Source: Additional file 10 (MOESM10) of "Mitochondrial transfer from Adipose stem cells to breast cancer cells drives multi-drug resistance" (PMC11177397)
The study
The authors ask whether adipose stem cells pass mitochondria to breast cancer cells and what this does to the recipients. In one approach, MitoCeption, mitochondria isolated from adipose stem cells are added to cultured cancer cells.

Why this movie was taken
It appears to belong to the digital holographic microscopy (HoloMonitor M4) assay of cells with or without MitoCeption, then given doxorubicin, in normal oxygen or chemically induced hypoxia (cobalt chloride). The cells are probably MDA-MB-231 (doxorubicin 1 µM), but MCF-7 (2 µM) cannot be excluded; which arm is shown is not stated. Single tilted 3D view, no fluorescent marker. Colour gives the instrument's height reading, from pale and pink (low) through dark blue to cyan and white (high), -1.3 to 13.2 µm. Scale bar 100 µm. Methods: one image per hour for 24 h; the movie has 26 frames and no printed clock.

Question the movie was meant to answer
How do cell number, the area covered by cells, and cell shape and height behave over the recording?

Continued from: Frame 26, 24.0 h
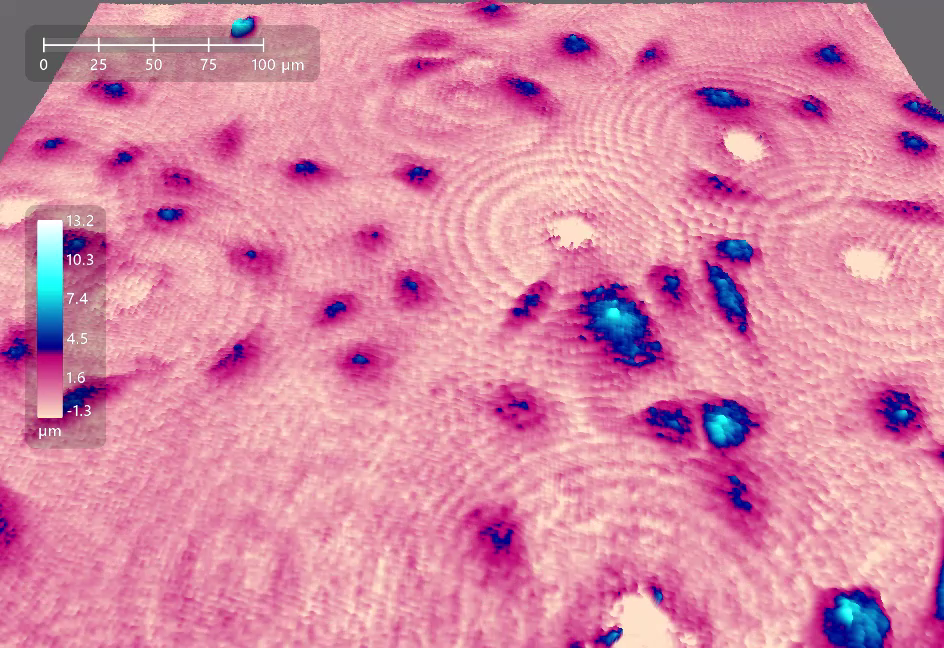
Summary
Adherent breast cancer cells, probably MDA-MB-231, balance integrin adhesion and actin protrusion, which spread them thin, against cortical actomyosin tension, which rounds them. Phase delay reports this as height, although dense cytoplasm can also read as tall. At 0 h about thirty separate cells, many compact, occupied mostly bare plastic. The clearest division ran from a spread cell at 0 h, through a 13 µm dome at 1.9 h and two lobes at 2.9 h, to separated daughters by 4.8 h; a small cell above the large-cell cluster probably divided by 6.7 h, and later candidates were unconvincing. Two rounded bodies, near or above 10 µm, persisted in the large-cell cluster from about 5.8 h and had probably re-spread by 13.4 h, so prolonged rounding there was not terminal. From 13.4 to 24 h cells crawled, met and parted without forming lasting groups. One tall cell rounded, became oval and then extended a ragged margin, arguing against steady decline. Large cells repeatedly crossed the borders. The thin cells on the left mostly stayed attached, and just over forty cells remained at 24 h. Neither drug action nor donated mitochondria could be seen.

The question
The movie answers this partly. Cell number rose from about thirty (0 h) to just over forty (24.0 h), through early division (mainly 1.9–6.7 h) plus immigration, so this is not a proliferation rate. After allowing for perspective, cell material above 2.5 µm covered about 4.4% of the visible area at 0 h, 7.4% at 9.6 h and 7.2% at 24.0 h. Material above 3.5 µm rose from about 2.3% to 4.2% at 9.6 h, then fell to about 2.9%. Cover therefore grew mostly in the first ten hours and then held while cells became flatter; the tilted view, thin margins and border crossing blur the exact values. The typical cell's highest point fell from about 7 µm at 1–3 h to about 5 µm after 14 h, while a few large cells switched between about 4 and 13 µm (7.7, 13.4, 19.2 h). No mass detachment or shrinkage occurred. In another holographic study doxorubicin rounded HeLa cells from about 4 h [PMC3894694], but cell line and dose differ. With the arm unknown and no identified control, effects of doxorubicin, hypoxia or MitoCeption cannot be judged.

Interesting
1. Cells differ greatly in size: with perspective allowed for, the domed cell at 24.0 h covers about 1,500–2,000 µm², against a median near 400 µm², and reads about six times the median volume. Reported MDA-MB-231 cells average about 335 µm² on the same instrument type [PMC12203836]. Polyploidy, drug-induced enlargement or a second cell type could explain this, but large cells were already present at 0 h. I am confident of the difference but unsure of its cause. Nuclear staining, DNA content and lineage markers would test it.

2. Some cells stayed rounded for hours, then probably re-spread without dividing (5.8–13.4 h), and one cell at the far left rounded, flattened and rounded again (11.5–24.0 h). Temporary adhesion loss or cortical contraction could let stressed cells recover. My confidence is moderate, because hourly sampling obscures identities. Imaging every few minutes with F-actin, paxillin, histone and caspase reporters, with and without ROCK inhibition, would separate recovery, mitosis and death.

3. The slender cell on the far right seems to move its thick part along a long process for about 190 µm between 13.4 and 22.1 h, at roughly 20–35 µm per hour apart from a pause near 16–17 h, as if pulling its nucleus along a path already laid down. Confidence is low to moderate, since a phase-reconstruction seam could mimic a thin process. Membrane and nuclear labels would verify it; myosin II inhibition would test the pulling.

